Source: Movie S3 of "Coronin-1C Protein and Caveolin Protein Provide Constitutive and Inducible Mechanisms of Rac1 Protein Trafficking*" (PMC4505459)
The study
The authors deplete or knock out trafficking proteins and a fibronectin receptor in mouse embryonic fibroblasts (MEFs), and test what happens to the small GTPase Rac1, a regulator of membrane protrusion, and to cell migration.

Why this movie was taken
It is part of the migration analysis in a fibrous environment. Cells were spread for 4 h, in medium with 10% serum, on cell-derived matrix, a fibrous matrix laid down by fibroblasts, then filmed with a 5x lens, one image every 10 min for about 10 h (printed clock 0 to 590 min). Three stacked panels: top, control (Ctrl); middle, caveolin-1 knockdown by siRNA (Cav1 KD); bottom, syndecan-4 knockout (Sdc4 -/-). Greyscale transmitted-light images, no fluorescent marker; the coloured lines appear to be paths of tracked cells, with colours only telling cells apart. No scale bar is given.

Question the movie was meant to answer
How do the migration paths of individual fibroblasts compare between the three conditions?

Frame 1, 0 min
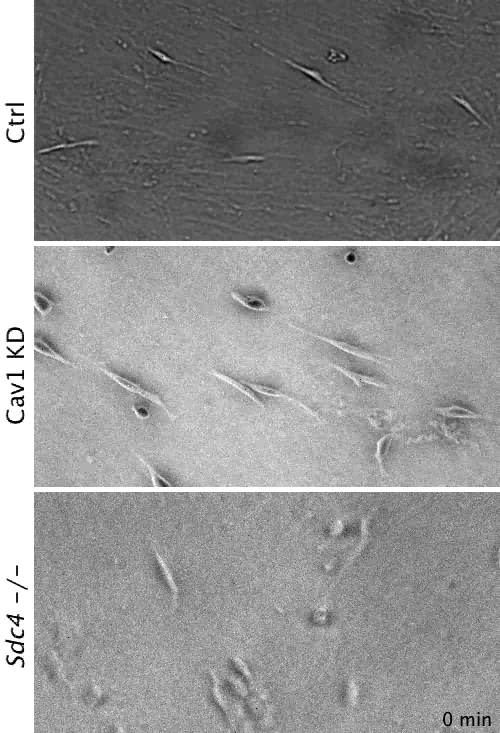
These fibroblasts have settled on a fibrous, fibronectin-containing matrix laid down by other fibroblasts, and most have already polarised along one axis. A fibroblast on such fibres grips them through integrins and syndecan-4, extends an actin-driven protrusion at one end, and pulls its rear forward by myosin contraction. Rac1 drives the protrusion, so where it is active helps decide whether a cell keeps its heading or starts new fronts. In earlier work, syndecan-4 engagement by fibronectin confined Rac1 activity to the leading edge, and caveolin was implicated in removing Rac1 from the membrane. Losing either could therefore leave Rac1 poorly confined and make paths less direct, which is what the tracking will test.

Four hours after plating, control cells are thin spindles lying roughly along the visible matrix grain, consistent with contact guidance. Many caveolin-1-depleted cells are also long and share a common diagonal, though a few are compact, perhaps less spread. The syndecan-4-null field has one clear spindle among shorter or clustered cells, but its softer focus makes shape comparison unsafe. So neither loss abolishes elongation. No paths are drawn yet, and a spindle shows a cell's axis, not which end leads, so speed and persistence remain open.

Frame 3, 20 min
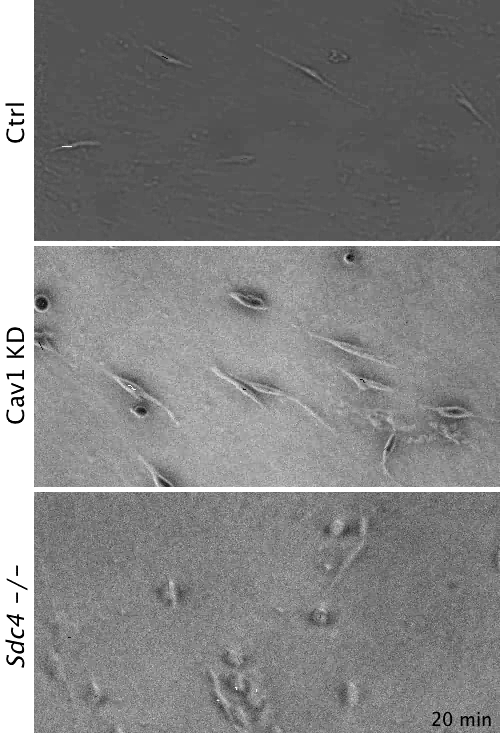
Cells in all three conditions are remodelling their ends faster than they move their bodies, as expected when protrusion and retraction cycle within minutes while net movement takes hours. The clearest change is in the syndecan-4-null spindle. Its upper end retracts in two steps toward the lower end, which stays almost in place, and leaves a compact cell. Its grip on the fibres at that end probably failed under myosin tension, but rounding before division or a rear pulled in before a move would look similar.

A control cell moves along its own axis while its trailing end shortens, leaving a short straight path, as contact guidance predicts. Among caveolin-1-depleted cells, one of the touching pair lengthens its thin process, while another cell at the field's edge rounds up, perhaps to divide or from weakened adhesion. That knockdown's visible paths are only a few pixels, with a small kink in one, so directness cannot yet be compared.

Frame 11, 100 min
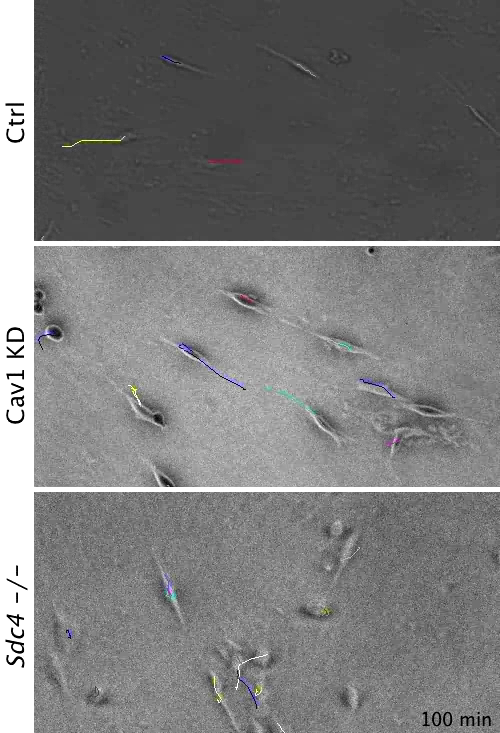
Control and caveolin-1-depleted fibroblasts both make directed runs along their axes. One control cell follows a nearly straight path along the matrix grain, while another reverses slightly, so guidance sets an axis without fixing direction.

The touching caveolin-1-depleted pair separates by 50 min and moves apart, perhaps by contact inhibition of locomotion. One cell runs straight, then starts doubling back. Its partner's body rounds behind a long leading process, pauses, and by 90 min has respread along that process as a single spindle. That suggests rear release and body contraction, not mitosis. At the field edge, the cell that rounded at 20 min stays round for about 50 min, then becomes two smaller bodies by 80 min, which favours division. A different, tracked cell just below it rounds up at 90 min, perhaps also for mitosis. A small round, unspread body lodges against the end of another depleted spindle.

The compact syndecan-4-null cell re-elongates without daughters, making division unlikely, yet its path only shuffles locally. A separate round null cell becomes two-lobed from 30 min, then spreads as one broad shape, so it may have divided. In the cluster, one null path turns sharply; poorly confined Rac1 could explain this, but so could collisions. Caveolin-1 loss has not prevented straight runs, and so few cells cannot rank persistence.

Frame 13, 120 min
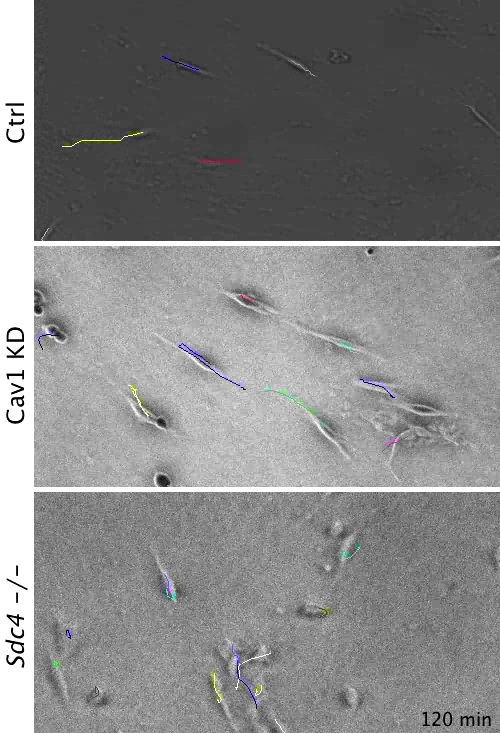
Fibroblasts in both upper conditions keep using a single axis but can change which end leads. In controls, two cells extend fairly straight paths along their spindles. The caveolin-1-depleted cell that had begun doubling back now retraces much of its outward run while still holding a long process behind it. Front and rear have probably swapped along the same fibres, so caveolin-1 loss has not freed this cell from contact guidance. Its former partner continues straight.

Another caveolin-1-depleted cell, at the lower edge, shortens and is round by 120 min, either entering mitosis or losing adhesion. The tracked cell at the side edge, round since about 90 min, becomes two-lobed by 120 min, as in cleavage, although bulging while it respreads would look similar. It is a neighbour of the two small bodies above it, which are still compact, so it is not one of those likely daughters.

The syndecan-4-null spindle now pulls in its lower end, mostly after 110 min, while its upper end holds. Both ends have therefore released in turn with little net travel, suggesting unstable polarity or grip. A null path in the cluster lengthens abruptly, but crowding makes that track uncertain.

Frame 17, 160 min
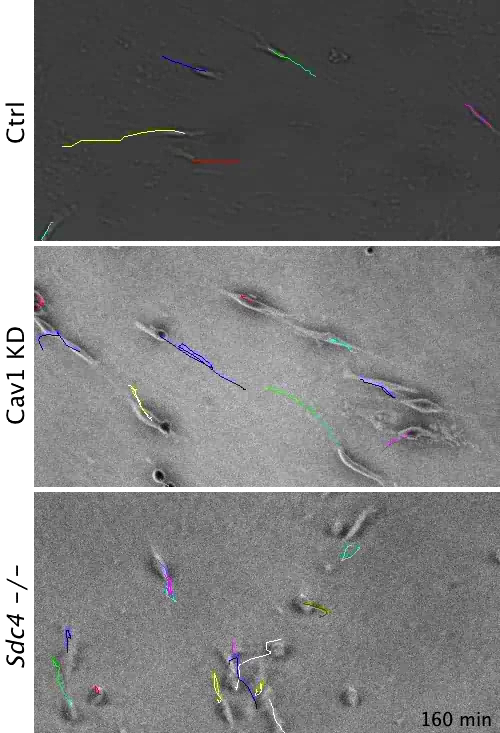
Two caveolin-1-depleted fibroblasts probably divide here. The two-lobed edge cell lengthens by 140 min and is two cells by 160 min, one staying at the edge and one running inward as a spindle; a cell hidden in the earlier overlap cannot be excluded. The round lower-edge cell lengthens at 140 min and has a second dark body beside it at 150 to 160 min, partly outside the field.

Other depleted cells advance in jumps, probably because the front keeps its grip while myosin tension builds until the rear adhesions fail. The cell that had doubled back stays stretched until 150 min; by 160 min its trailing end is gone and its rounded body sits far along the process it had kept, reversing again on the same axis. Its former partner rounds behind a leading process at 150 min and is a spindle farther on at 160 min.

Controls move in smaller steps along gently curved paths, and one has swung onto an oblique line that its drawn path does not yet follow.

One syndecan-4-null path lengthens abruptly at 150 min because a stretched cell releases its upper end and its body is drawn to the lower one. Other null paths loop, turn sharply or shuffle, consistent with poorly confined Rac1, but crowding limits that inference.

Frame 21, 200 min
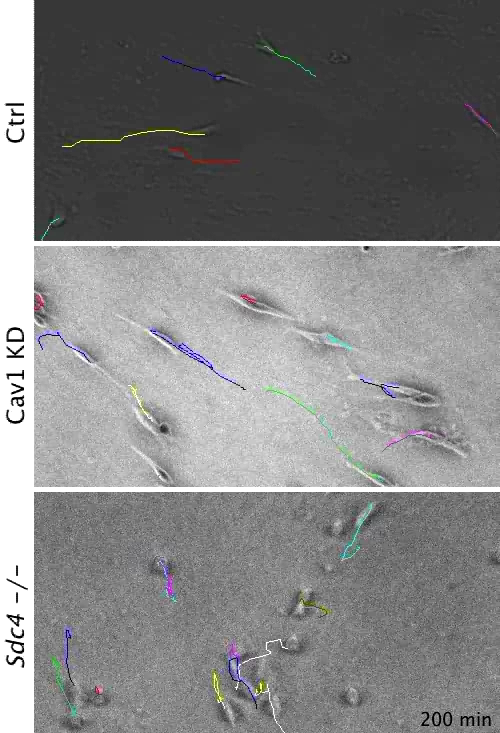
Fibroblasts in all three conditions can sustain directed movement here, but respreading and changes of heading interrupt it. The repeatedly reversing caveolin-1-depleted cell spends most of this interval rebuilding a spindle: its round body flattens by 190 min and a fine process extends ahead on the old axis, with little net travel. Its former partner runs on toward the field edge. The lower-edge cell respreads into a spindle and sends a long process inward, as expected of a daughter once its likely sister is out of view. Near the right side, another depleted cell doubles back along its own path, so reversal is not confined to one depleted cell.

Two controls travel in opposite directions along the same grain. One has been crossing obliquely since about 140 min, perhaps onto a neighbouring fibre; its path shows this only as a sudden sidestep at 200 min, because the track lagged behind the cell.

Among syndecan-4-null cells, the looping track now joins the elongated cell near the upper edge and runs fairly straight, clarifying the earlier match, and a left-hand cell also makes a direct run. The former spindle compacts again, near its upper end, while cluster paths still zigzag. Receptor loss therefore permits persistence; unstable Rac1 confinement may make it intermittent.

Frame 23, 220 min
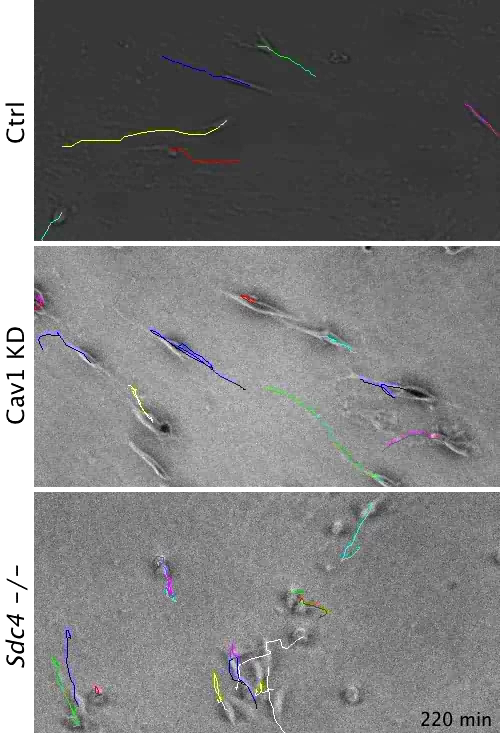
Contact guidance still sets the axis for most fibroblasts, while the choice of leading end remains labile. The repeatedly reversing caveolin-1-depleted cell withdraws the fine process it had extended by 200 min, and its body shifts back the other way on the same line. That process was therefore a protrusion that failed to become a lasting front, perhaps because its adhesions did not mature or Rac1 activity shifted to the opposite end. Two other depleted cells on a shared diagonal stay joined tip to tip, as their processes have been on and off since about 130 min, without retracting. A third keeps its place and shape, with the small round body still stuck to its end.

One control advances straight along its spindle, whereas another turns obliquely off its previous line, so controls also change heading.

Among syndecan-4-null cells, the left-hand runner continues directly and one cluster cell moves outward from its neighbours. The null cell that looked two-lobed early on is now two adjoining bodies with separate tracks, either daughters parting or two cells all along. The former spindle stays compact with little travel, so slow repolarisation or early mitotic rounding is possible, though its weak contrast could hide thin processes.

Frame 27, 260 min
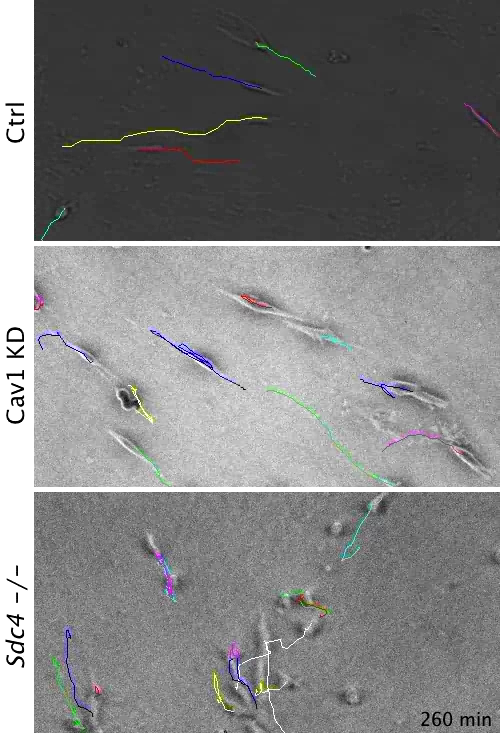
One caveolin-1-depleted fibroblast is probably dividing. It shortens from a spindle at 230 min, is round with a sharp bright rim by 240 to 250 min, and is two-lobed by 260 min, a pace that fits mitotic rounding followed by cleavage. The small round body that has been stuck to it for hours stays attached as a third, dimmer-edged lump, so lobes alone are weak evidence; two respreading daughters would confirm division. The path's backward turn follows the rounding body and should not count as steering.

Other depleted cells keep to their axes. The respread lower-edge cell travels back into the field, the repeated reverser goes on sliding back along its old line and stops by about 260 min, and the touching pair stays together, processes overlapping, without repulsion.

The control that turned obliquely resumes running along the grain, perhaps after changing fibres, while another runs the opposite way.

The compact syndecan-4-null cell lengthens on its old axis at 230 to 240 min and then parts: from 250 min two bodies lie on that axis with a widening gap. It has therefore probably divided after rounding at 200 to 220 min, although soft focus hides the cleavage itself. Its stall was then part of a division rather than failed polarity.

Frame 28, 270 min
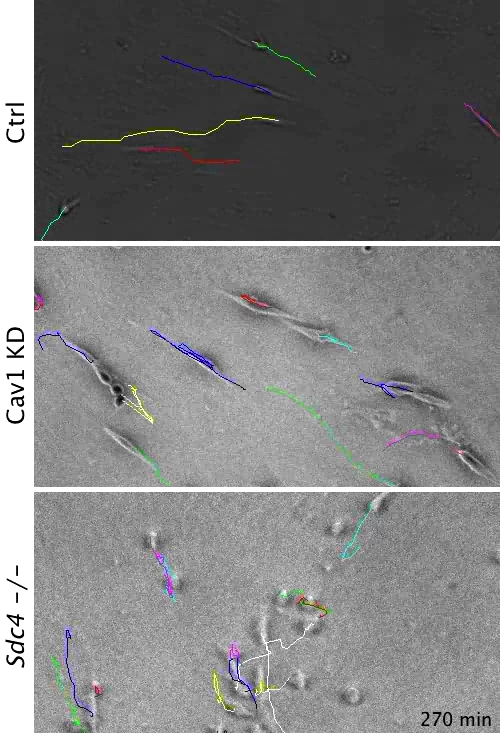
The caveolin-1-depleted fibroblast is probably completing cleavage. Its two-lobed body has become separate bodies in a chain, the uppermost already oval and reaching up the diagonal toward the neighbour, which strengthens the division reading, although large blebs are not excluded. The chain holds three bodies because the small round one stuck to the mother is still attached; which lump it is cannot be told here. The neighbour probably has not jumped in, since its own body and path end have not moved. The long straight segments just added to the dividing cell's track are probably tracking jumps, not migration.

The depleted touching pair still overlaps without retracting, and controls add short steps along the grain in both directions.

Among syndecan-4-null cells, one edges outward from the cluster. The two bodies from the former spindle move farther apart along its axis, the upper one rounder and the lower one compact. Likely daughters of a null cell can therefore separate along the mother's axis, though neither has yet formed a clear spindle.

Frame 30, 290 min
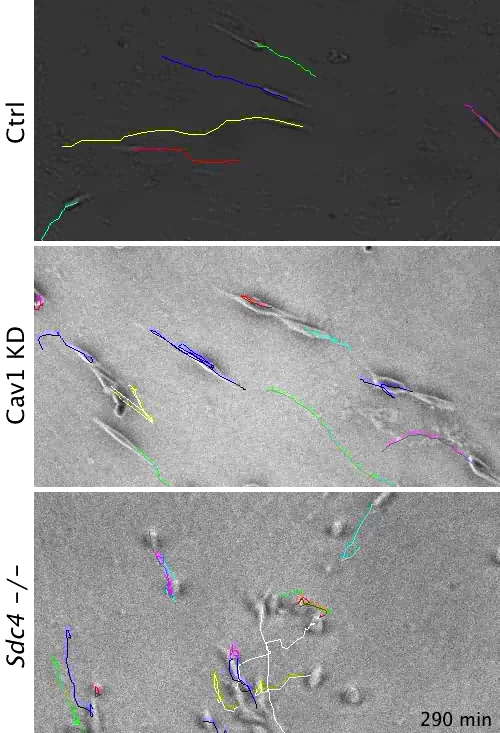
The caveolin-1-depleted cell's division now looks likely: the rounded bodies reattach and spread instead of collapsing back into one cell. By 280 min the upper part of the chain is flattening, and by 290 min it has become forked, thin processes, while the lowest part is still compact. The daughters are probably rebuilding adhesions at different rates, but contact with the neighbour and the small round body still stuck to the lower part blur which cell is which.

The touching depleted pair slides into greater overlap, because one partner's path backs toward the other. Contact repulsion is therefore absent here, perhaps because shared fibres guide both cells. The lower-edge cell keeps advancing into the field.

Controls sustain directed runs: one adds the longest step along the grain, another follows its spindle, and a third bends toward its new long axis.

One syndecan-4-null cell continues fairly straight out of the cluster, so receptor loss still permits directed escape. The two bodies from the former null spindle stay compact at opposite ends of its old axis, so these likely daughters part but are slow to respread and migrate.

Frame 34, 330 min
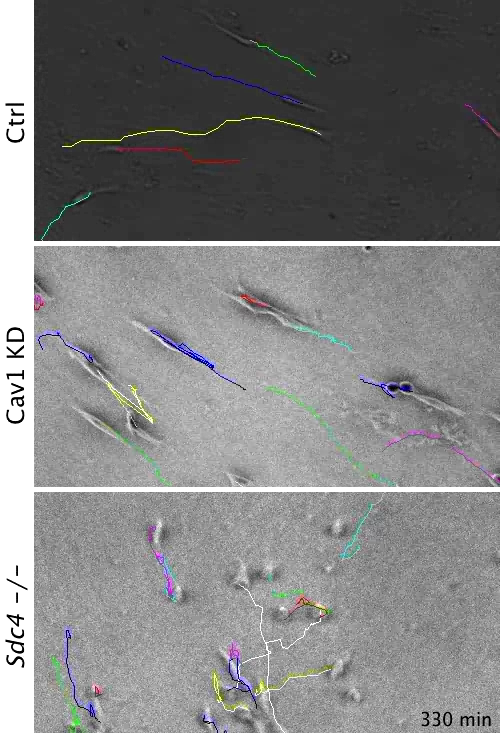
A second tracked caveolin-1-depleted fibroblast is almost certainly dividing. The cell near the field's right side rounds by 300 min, is still a single round body at 310 min, and is cleaved into two adjoining round bodies by 320 min. From the division before it, the lower compact body sends a new process along the shared diagonal and elongates by 330 min, while the upper cell is already a long spindle. This respreading strengthens that division reading, and the depleted cells evidently still cycle and repolarise along fibres.

The overlapping depleted pair does not separate; the lower-edge cell continues steadily inward, and the reverser extends a process at its upper end.

Controls lengthen their paths along their axes without reversing.

Two syndecan-4-null cells leave the cluster on fairly direct runs. The two bodies from the former null spindle drift still farther apart, and the upper one, now tracked on its own, elongates and begins to veer off the old axis. If they are daughters, they inherit the axis only as a line of separation and then choose their own headings.

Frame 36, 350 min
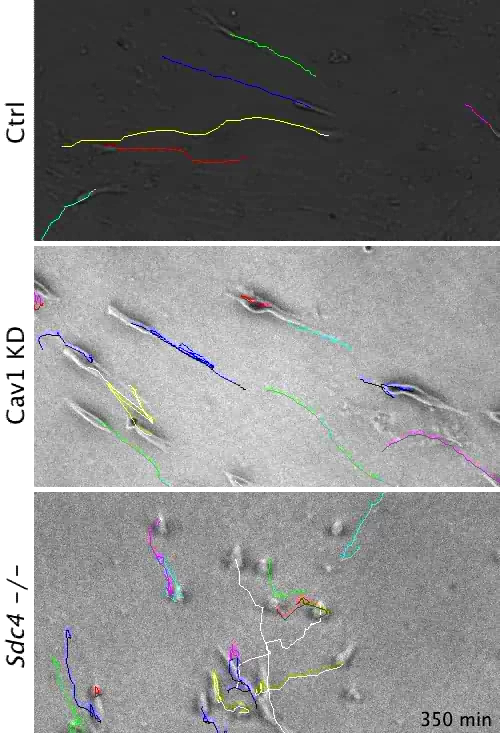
The second caveolin-1-depleted cell has now finished dividing: its two round bodies lose their bright outlines by 340 min and flatten into a long profile on the shared diagonal by 350 min. The daughters are probably rebuilding adhesions along the same fibres, though overlap with a neighbour hides their boundary.

The repeated reverser turns its upper protrusion into real travel. The process lengthens by 340 min while the body bulges behind it, then the body follows, carrying the path past its earlier range. This front probably gained firmer grip than the one that failed at 220 min. From the first division, the upper daughter keeps moving away, while the track drops straight to the lower one, probably an identity switch rather than a reversal.

Controls keep lengthening their paths along the grain.

Among syndecan-4-null cells, one leaving the cluster elongates and continues outward, and another runs on as a clearer spindle. Others turn sharply, so directed movement coexists with frequent reorientation.

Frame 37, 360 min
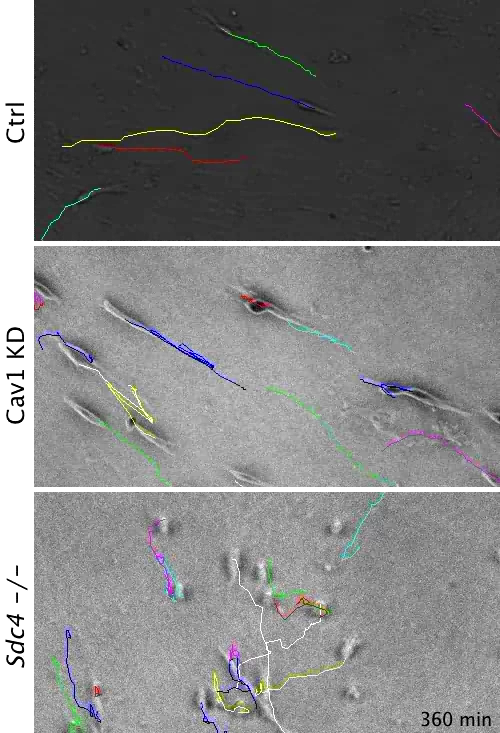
Caveolin-1-depleted fibroblasts now mostly advance by steady gliding rather than jumps, their fronts and bodies moving together along the shared diagonal. The reverser's upper end pushes on and its body follows, so its new front has held for another interval. That fits adhesions that have matured enough to carry traction, though it has reversed before. The first division's likely daughters lengthen away from each other on one line, the upper extending its thin leading end while the lower advances at the opposite tip. Shared fibres probably set their common axis, and each has probably built its own front. The overlapping pair stays together, its darker body bulging slightly, without separating.

Controls add only short steps, keeping to their established lines.

Among syndecan-4-null cells, the outward runner moves a little farther from the cluster, and a path inside the cluster lengthens across its neighbours' tracks. Most others barely travel, so directed movement remains uneven between cells.

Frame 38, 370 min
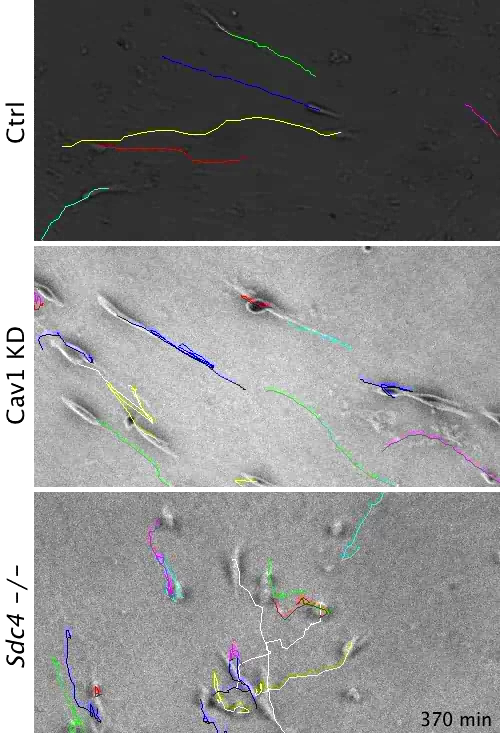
The reversing caveolin-1-depleted fibroblast keeps the same front for yet another interval. Its blunt upper end advances and its body and path follow on the old line, so its polarity is now more stable, probably through sustained protrusion and traction at that end. The first division's likely daughters still stretch in opposite directions along one axis, and the lower-edge cell keeps gliding inward. The overlapping pair stays put with the bulging body unchanged, so prolonged contact still triggers no separation. Near the right side, the second division's products form a longer, partly split profile, perhaps daughters beginning to part, though the neighbour still obscures which cell is which.

Controls add small steps along their axes.

The syndecan-4-null cell that left the cluster now turns from its outward course onto its own oblique long axis. It is away from close neighbours, so collision is a less likely cause; an internal shift of the front or a change of fibre could explain it.

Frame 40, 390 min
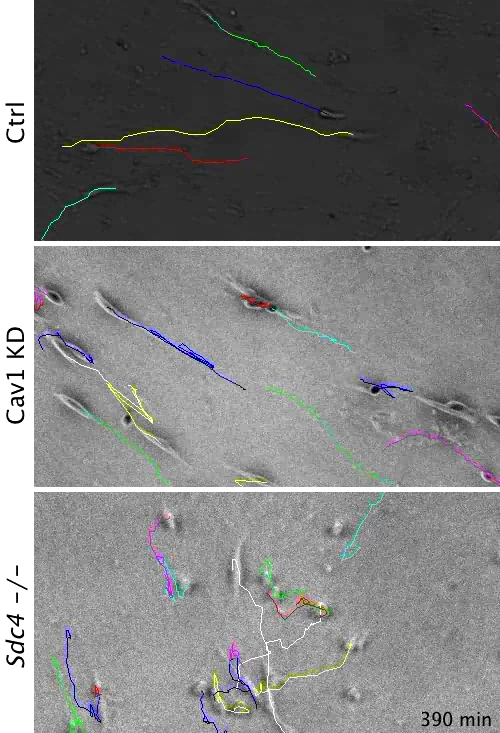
The overlapping caveolin-1-depleted pair is rearranging. Its bulging body, dark and rounded since about 350 min, is replaced at 380 min by two round bodies side by side along the shared axis, which flatten by 390 min while one partner's path extends back to the lower body. Either the two cell bodies are sliding past each other along shared fibres, or one partner rounded and divided. About 30 min of rounding, two bodies and respreading favour division, but the overlap hides cell number. The second division's products come apart: one stays as a compact body, while a dark body, probably its sister, slides outward along the neighbouring spindle. The reverser's body still follows its upper front, though that end barely advances.

One control becomes shorter because its trailing end catches up with a leading end that still creeps forward, while another keeps gliding.

The syndecan-4-null cell that left the cluster collapses abruptly between 380 and 390 min into a compact, perhaps two-part shape without travel. This may be lost grip or early division. Another null cell extends a long upper process, and a third rounds while its path loops.

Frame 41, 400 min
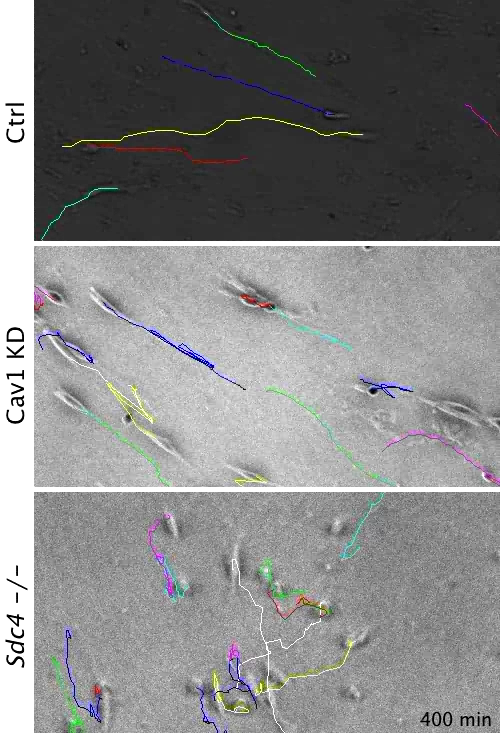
The syndecan-4-null cell that collapsed at 390 min has probably regained its polarity: its compact, apparently two-part body is now a single short spindle on its earlier oblique axis, with almost no net travel. That favours temporary loss of grip over early division, though soft focus could hide a second cell. Other null paths add little, so changing shape again outpaces moving.

The second caveolin-1-depleted division's products part further. A gap opens as the likely sister slides on outward along the neighbouring spindle, while the compact body keeps a short process on the opposite side, probably the start of its own front. In the overlapping pair, a second process now lies beside the first at the upper end, suggesting two cells spread in parallel on shared fibres; whether a division added a third stays open. The reverser's blunt front advances again and its body follows, so the stall at 390 min was brief.

The shortened control takes one more step along the same line but stays compact instead of lengthening again, and another runs along the grain.

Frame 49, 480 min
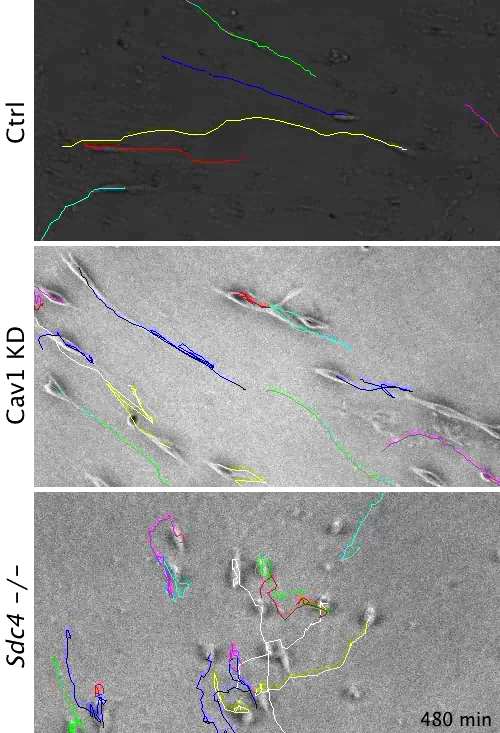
Caveolin-1-depleted fibroblasts now resolve their crowded contacts by moving apart along shared fibres. In the long-overlapping pair, one body slides down the axis between about 430 and 450 min, and its path doubles back beside its old line. The cells end in tandem, so contact delayed separation rather than preventing it. A side process near their junction, from about 450 min, belongs to one of them or to a hidden third cell.

The second division's compact product flattens by 430 min, then travels as a spindle with a trailing process, opposite to its likely sister, completing repolarisation. The reverser glides behind its upper front, whereas the first division's lower product stays nearly still.

One control sustains a long run with a gentle bend, and another runs out of the field by about 430 min. The shortened one barely advances. A fourth stalls at the end of its outward run and puts out a process at its former rear from about 430 min, perhaps preparing to reverse.

The syndecan-4-null cell that collapsed earlier stretches by 430 to 440 min, pulls its body forward and shortens again, favouring transient grip loss over division. Another null path climbs fairly directly, but several curl back or loop locally. Intermittent polarity, perhaps from poorly confined Rac1, fits, though crowding contributes in the cluster.

